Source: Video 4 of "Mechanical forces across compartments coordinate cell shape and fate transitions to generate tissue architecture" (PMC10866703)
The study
The authors ask how mechanical forces in the epidermis and the underlying dermis relate to the formation of the hair follicle placode, a local epithelial thickening that gives rise to the follicle. They combine live imaging of whole embryos, laser ablation, genetics and modelling.

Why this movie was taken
It is part of the measurements of mechanical stress at embryonic day 14.5. Embryos carry a membrane-targeted Tomato reporter (R26R mT/mG), shown in grey, which outlines the cells. Left panels: interfollicular epidermis. Right panels: a placode, cut at the placode–epidermis boundary. Top: membrane signal alone. Bottom: the same fields with yellow arrows from particle image velocimetry (PIV), giving size and direction of tissue displacement; red outlines mark the region ablated with a two-photon laser. One image per second for 40 s, with ablation at 5 s; the printed clock runs from 00:00 to 00:39. Scale bar 20 µm.

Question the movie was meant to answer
How does the tissue on each side of a circular cut move, in the epidermis and at the placode–epidermis boundary, and what does this say about tension there?

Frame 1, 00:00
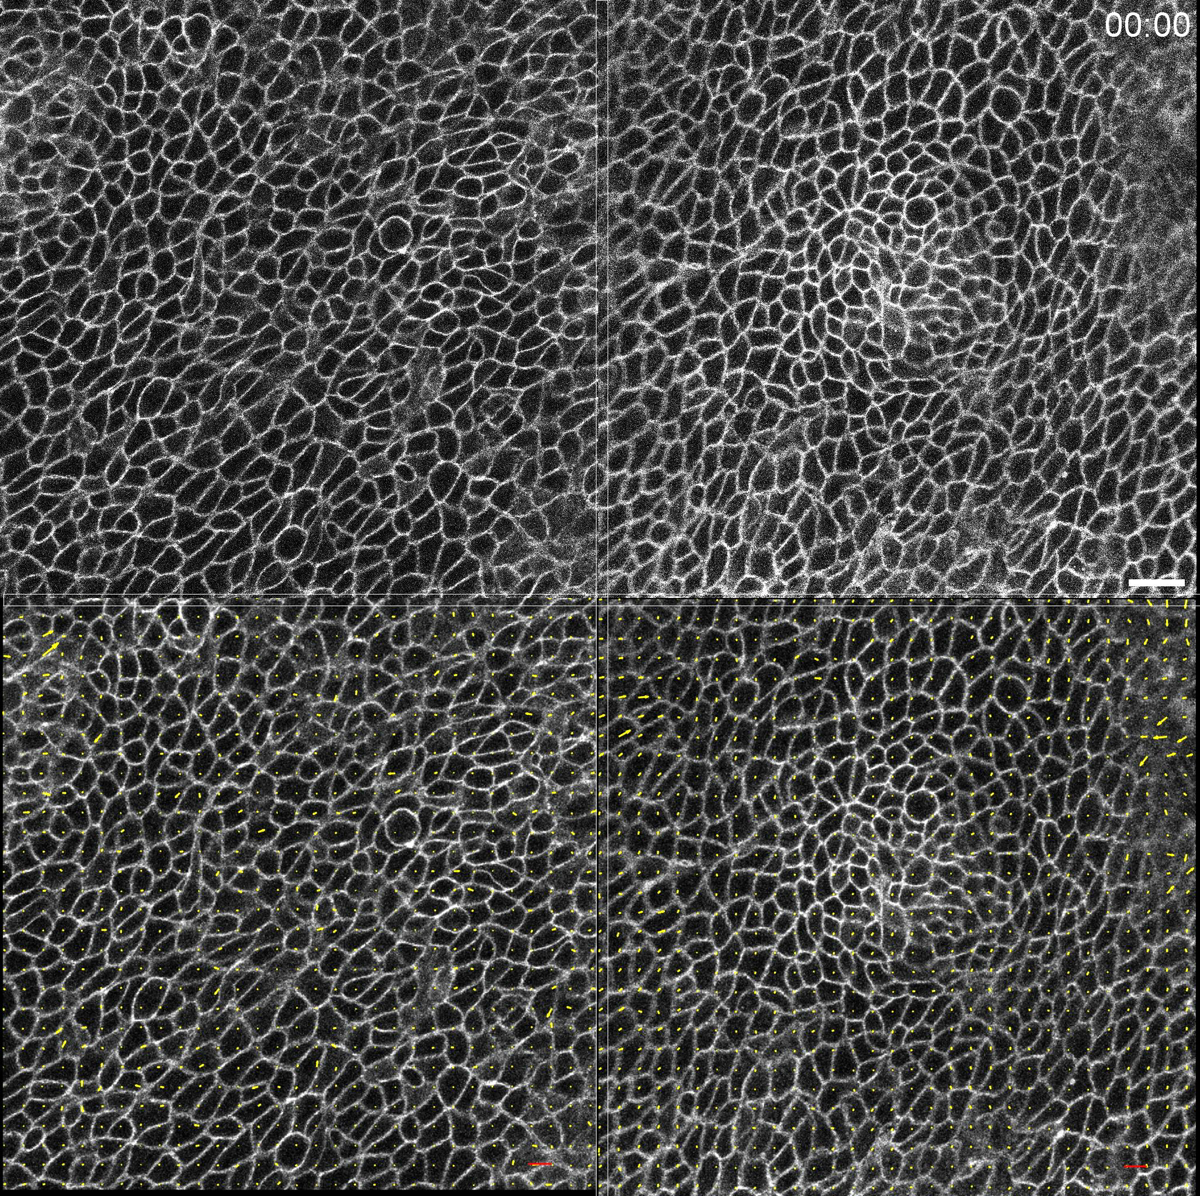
The embryonic epidermis is a continuous sheet in which cadherin junctions couple the actomyosin cortex of each cell to its neighbours, so tension generated anywhere is carried across many cells. Beneath it lie a basement membrane and the dermis, which resist or add to that tension. At E14.5, Wnt/Eda signalling has set apart placodes, where, from other work, basal cells gather, become compact and tall, and begin to push down into the dermis.

Membrane-Tomato shows both tissues still intact. The interfollicular cells form a fairly open mosaic, with many stretched along a shared oblique axis, suggesting anisotropic stress or growth, though shape alone cannot prove tension. The placode cells are smaller and tightly packed, with crowded membranes, and cells around part of their rim curve along the boundary. The large round cells in both tissues are probably in mitosis.

Neither tissue is moving appreciably: displacement arrows are mostly dots, and the longer ones cluster mainly where membranes are out of focus, so they are probably tracking noise. Balanced forces can be large yet invisible, which is why a cut is needed. Severing a ring of cells will release the load, and the initial recoil on each side will report tension relative to local drag and stiffness.

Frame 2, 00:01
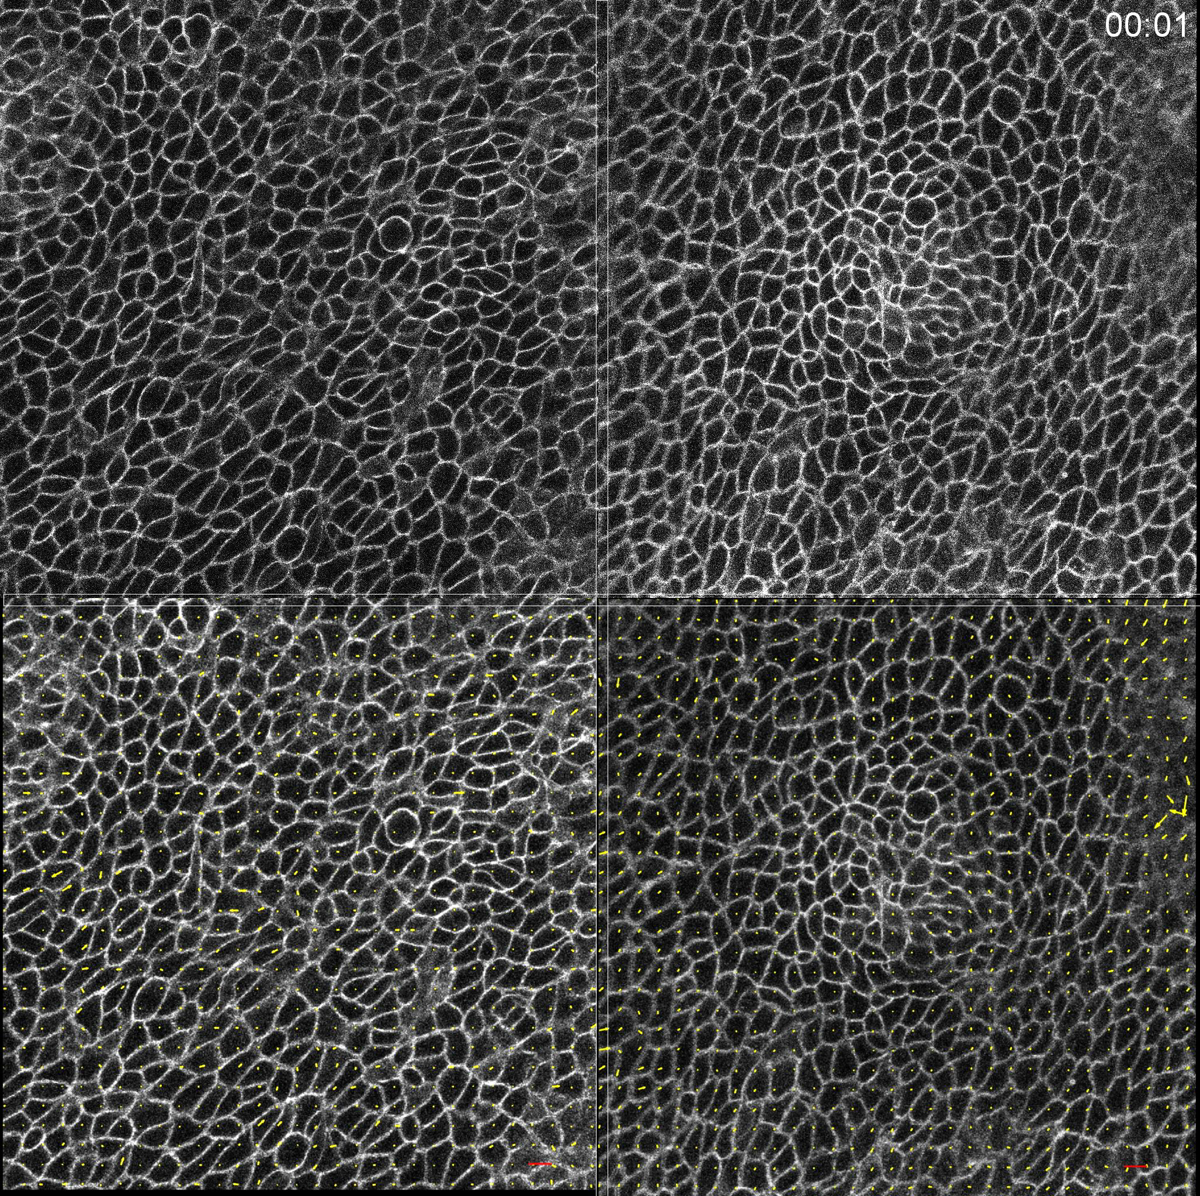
Both tissues stay in mechanical balance over this second: the interfollicular cells and the compact placode cells keep the same neighbours and outlines, and the large rounded cells stay round. Actomyosin turnover and junction remodelling generally take tens of seconds to minutes, so one second is too short for the cells to rearrange by their own activity. Fast movement after the cut can therefore be attributed mainly to released stress.

The few longer displacement arrows in the interfollicular epidermis have moved to different cells rather than persisting, and those beside the placode remain mostly in the blurred tissue at the edge of the field. This supports tracking noise over a steady flow, though in the epidermis they are less confined to blurred areas than I suggested. Short, similarly angled arrows around part of the placode could reflect slight drift of the embryo. Neither tissue shows coherent movement toward or away from a centre, which is the baseline for judging recoil.

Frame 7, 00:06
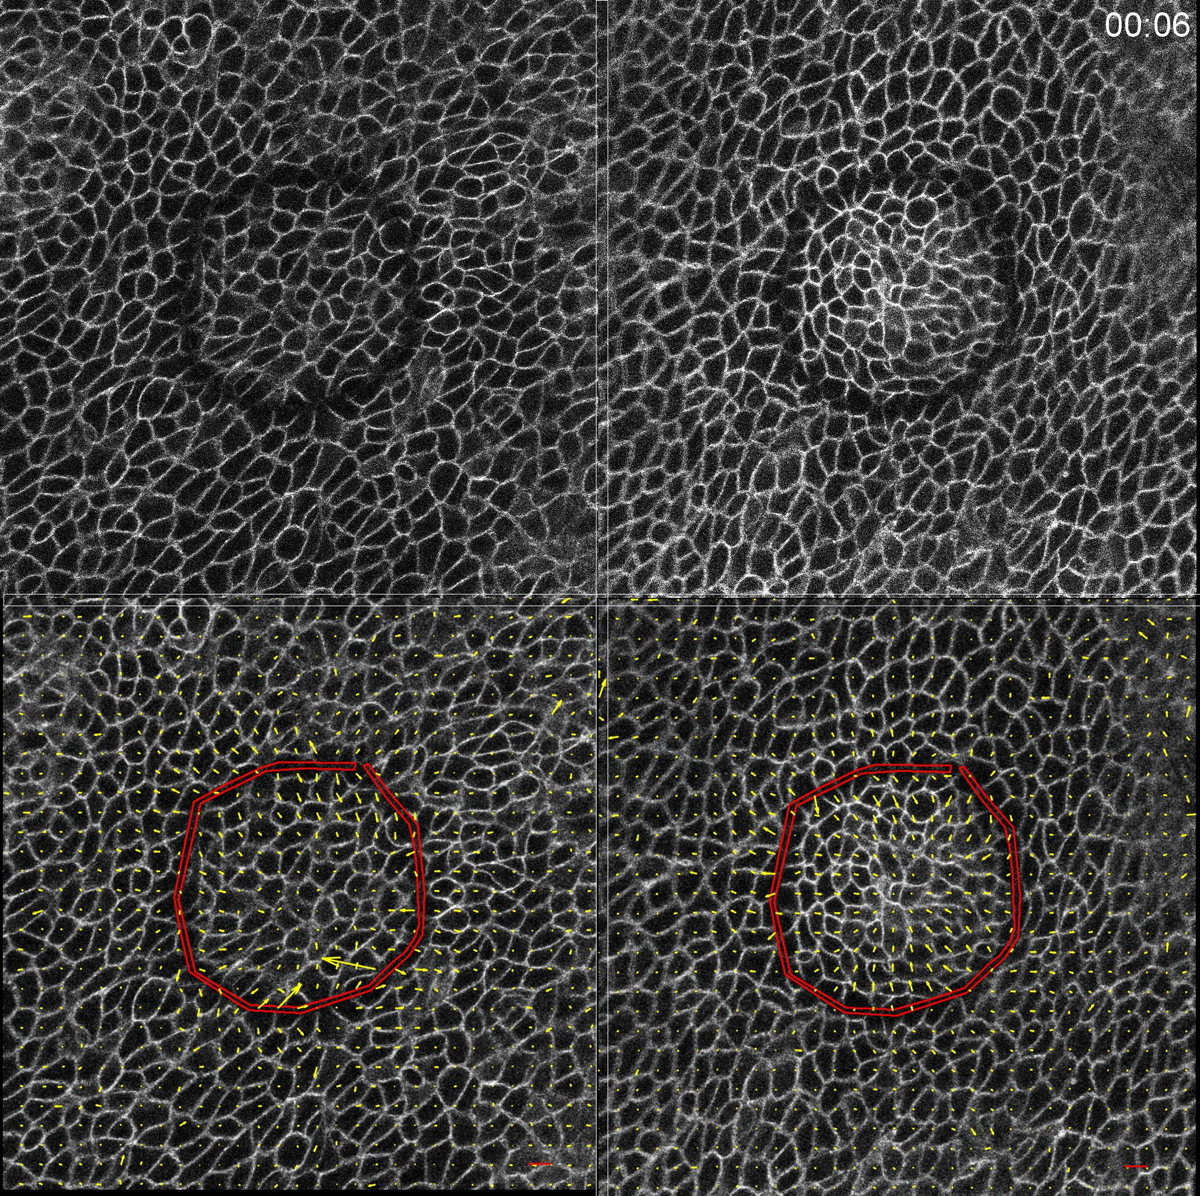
Cutting the ring breaks the mechanical link between the enclosed cells and their surroundings, and both tissues recoil at once, so both were carrying tension across the cut. Up to 00:04 the cells stay in place. At 00:05 a dark band replaces the ring's membrane-Tomato signal and the first recoil is already measurable; by 00:06 displacement is clearly organised around the cut. The band's darkness partly reflects bleaching, so cell movement is better evidence of recoil.

In the interfollicular epidermis, cells inside the cut retract inward and those outside pull away, mostly close to the cut, as expected for a sheet under tension. A few very long arrows beside the cut are probably mistracked. Cells just outside the cut leave at about 0.08 µm/s in both fields, so if drag is similar, tension across the placode boundary is close to that in the epidermis.

In the placode, inward movement spreads through much of the enclosed cell group and is faster near its rim (about 0.26 µm by 00:06) than in the epidermal patch (0.18 µm). The placode may be contractile as a unit, pulling on its boundary, or it may be softer or more weakly attached below, so that the same tension moves it further.

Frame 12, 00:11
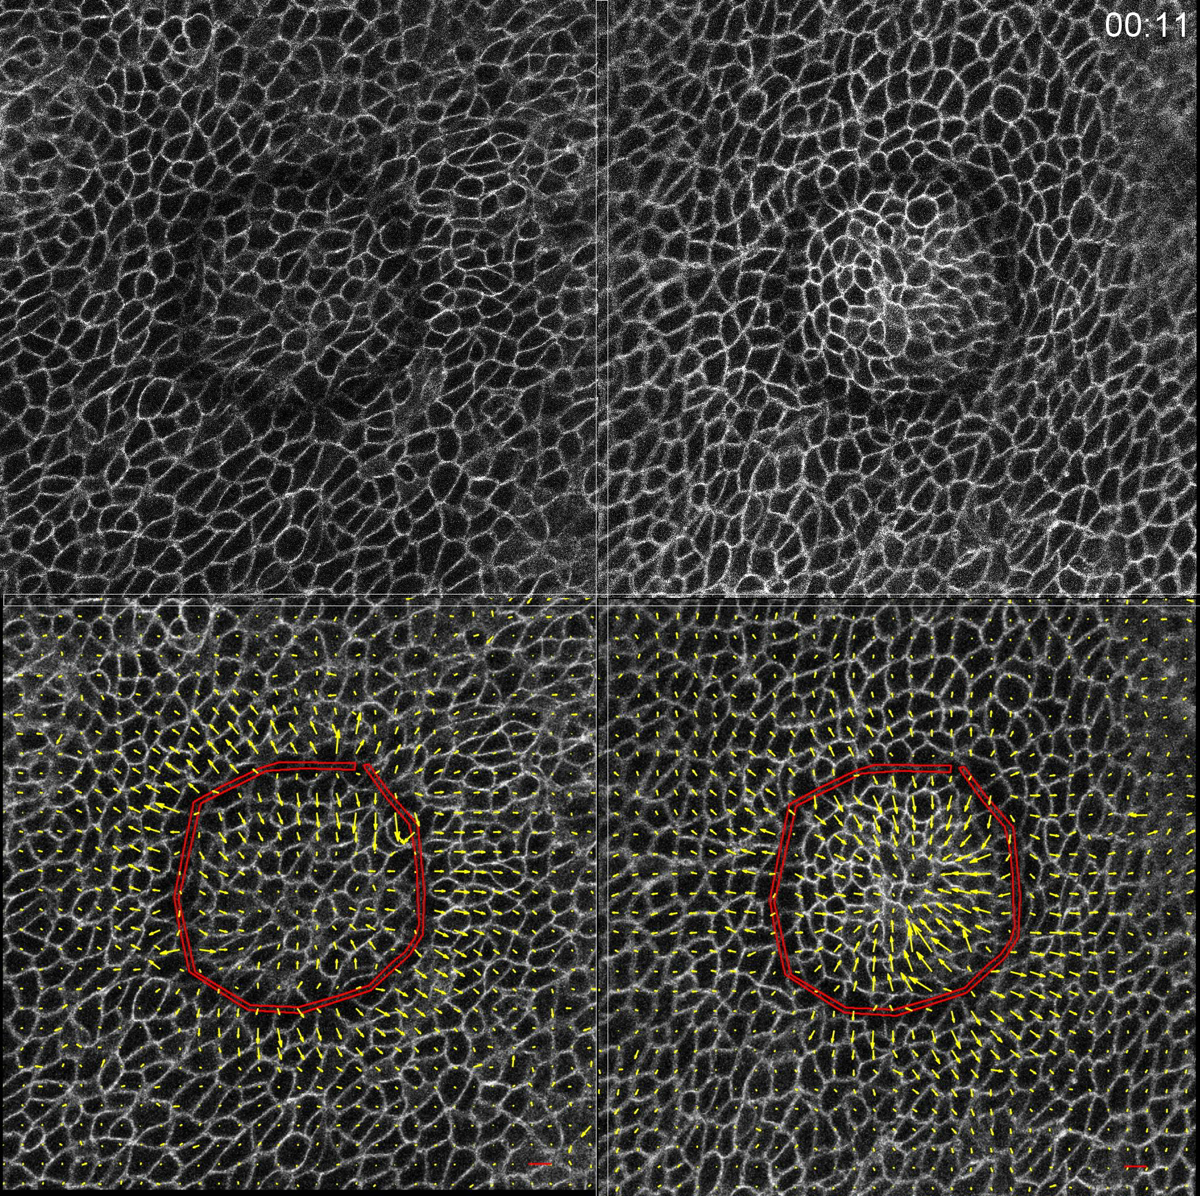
Both tissues keep relaxing as released tension works against viscous drag and attachment to underlying tissue. The arrows show movement accumulated since just before the cut, so they lengthen even though recoil is slowing, from about 0.08 µm/s at first to about 0.05 µm/s outside the epidermal cut and less outside the placode.

In the interfollicular epidermis, outward retraction now reaches several cell rows beyond the cut. Inside, cells near much of the rim move inward while those further in move less than uniform shrinking would require, as expected if basal attachment holds the patch and confines relaxation to its edge. Outside, recoil is modestly stronger across the oblique cell axis I noted earlier than along it, so elongation is not a simple readout of tension.

Placode cells instead converge on a point near the centre, with displacement growing almost in proportion to distance from the centre, so the group shrinks nearly evenly across its width, by roughly 1.5–2%. This supports the placode shrinking as a unit, through greater contractility, softness or weaker anchorage. Convergence is uneven, perhaps from unequal tension, incomplete cutting or tilt. Surrounding cells also retract outward, most clearly on one flank, so the epidermis was pulling back on the placode.

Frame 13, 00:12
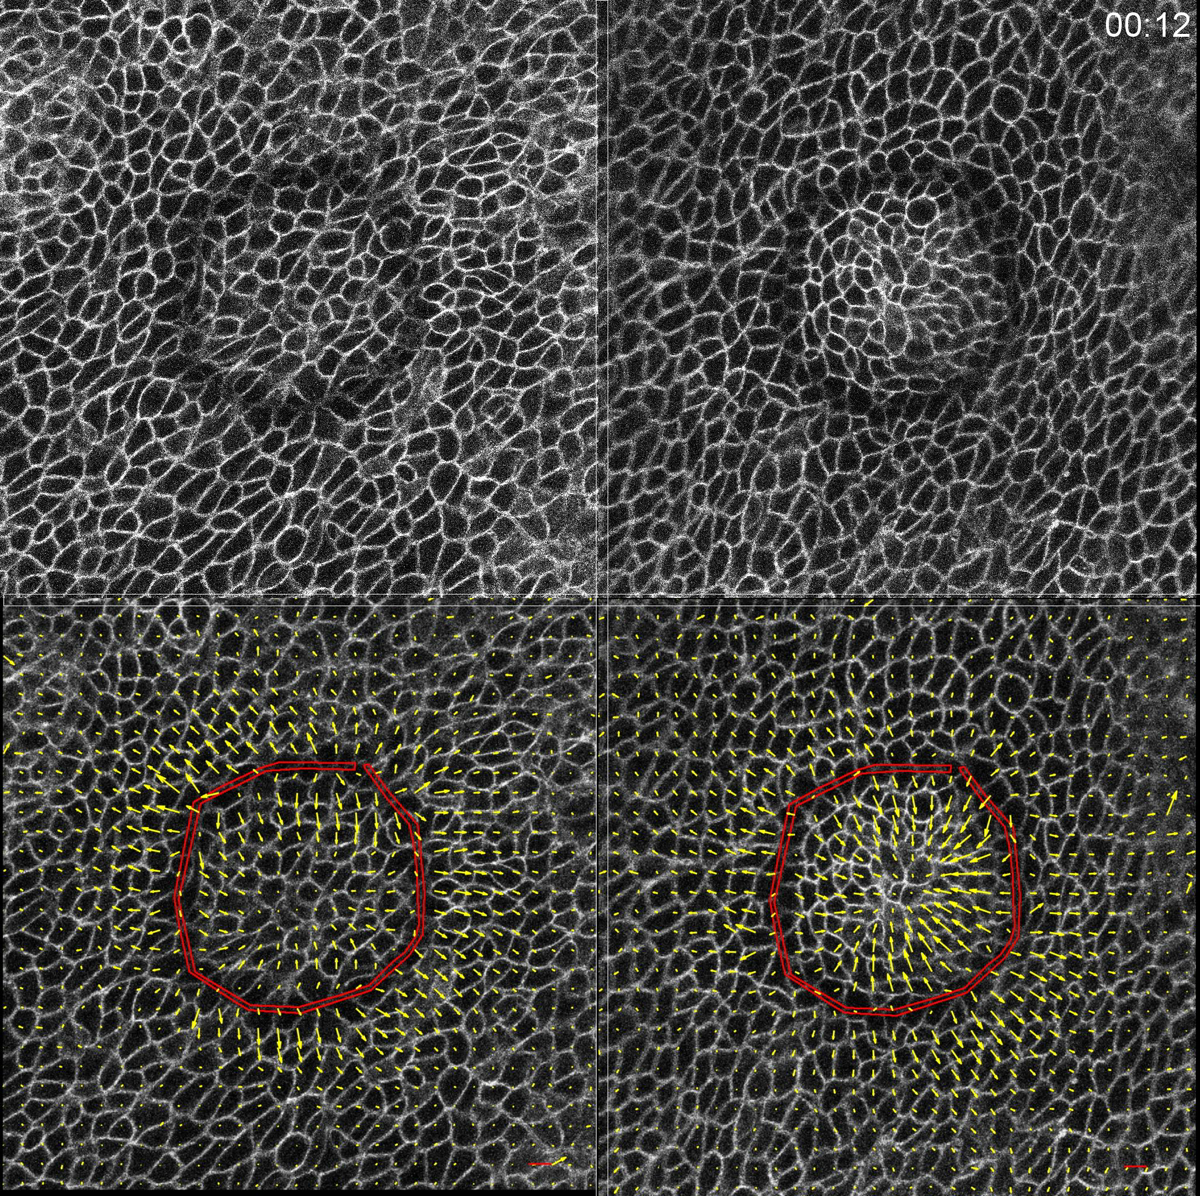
Both tissues are relaxing more slowly than at first: over this second the cells keep their neighbours and almost the same positions, and the displacement pattern is nearly unchanged. Recoil outside the cuts has slowed from about 0.08 µm/s just after the cut to about 0.04 µm/s, but it has not stopped; the epidermis has retracted about 0.4 µm and is still moving. A fast start followed by gradual slowing is what a tensed sheet does when its load is taken up by drag and by elastic or basal resistance.

The contrast between the tissues holds. In the epidermal patch, inward displacement is still largest near parts of the rim and small at the centre, whereas placode cells remain drawn toward one interior point, most strongly from one flank. This persistence makes mistracking an unlikely cause of the convergence, but does not separate contractility from weak anchorage.

Membrane-Tomato appears to brighten across the whole epidermal field, but only in the upper of its two panels, so this is a display change rather than compaction.

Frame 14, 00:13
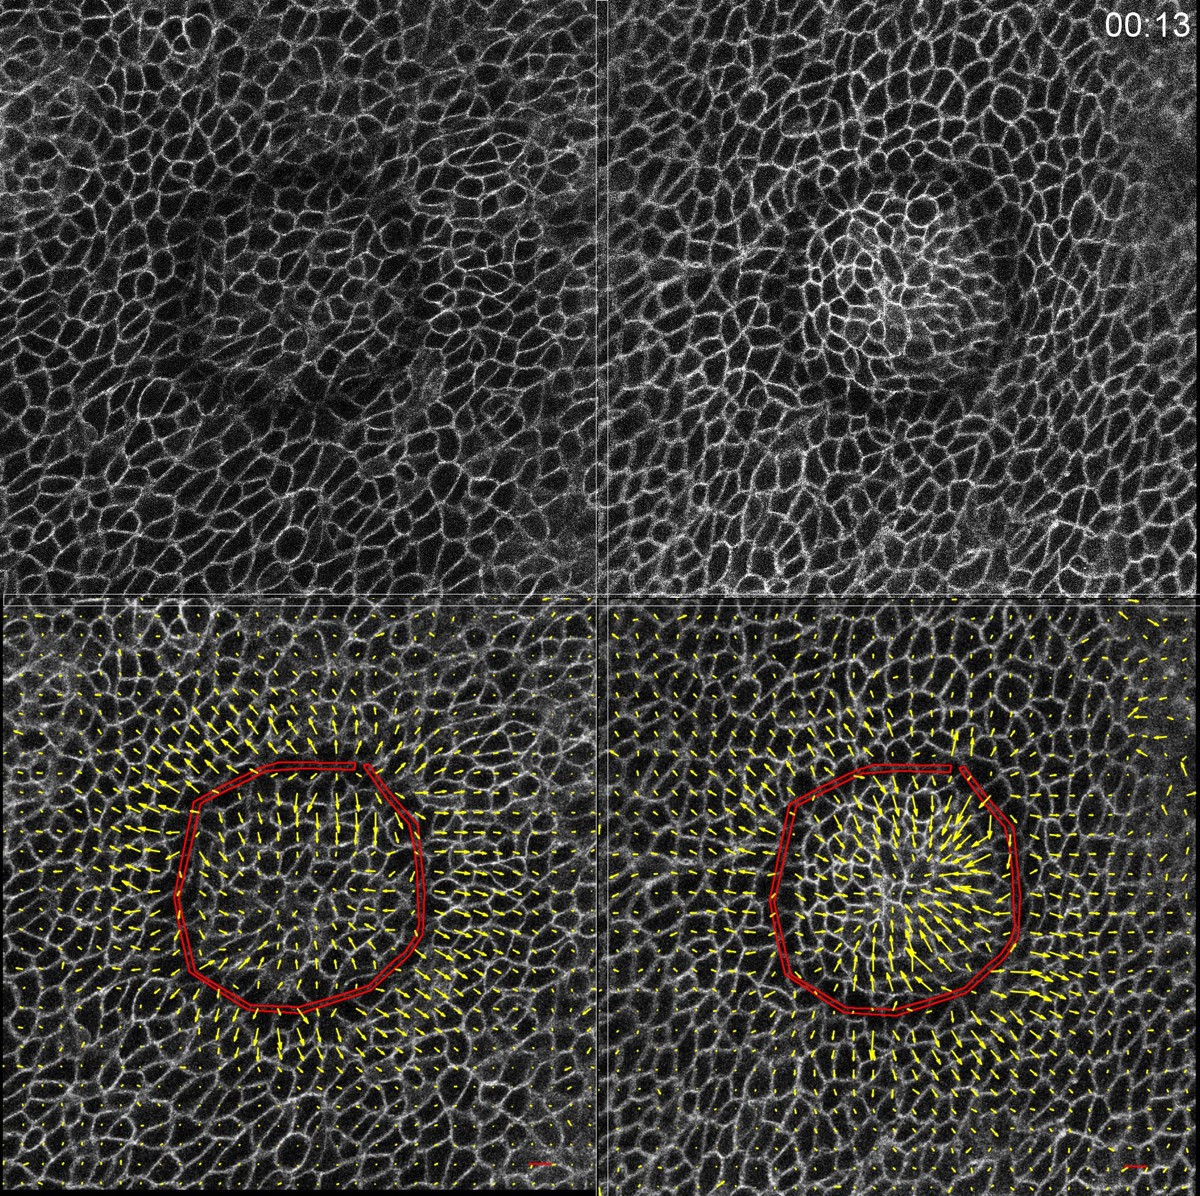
Both tissues stay in slow relaxation. Over this second the cells keep their neighbours and outlines, and the displacement pattern hardly changes: the epidermal patch is drawn in mostly near its rim, while the placode still converges on one interior point. The epidermal membrane-Tomato signal falls back across the whole field, confirming that its earlier brightening was an imaging fluctuation.

In the interfollicular epidermis, outward displacement fades to almost nothing several cell rows from the cut. Drag and attachment to the basement membrane probably take up the released load over that distance, so distant cells barely register the wound.

Faint cell outlines remain in parts of the dimmed epidermal ring, so the cut has not left a fully open gap. The laser may have broken cortical and junctional tension while leaving some membrane in place, or deeper cells may be showing through. Either way, recoil reports lost mechanical continuity, not cell removal. New scattered arrows beside the placode field's blurred edge are probably mistracking.

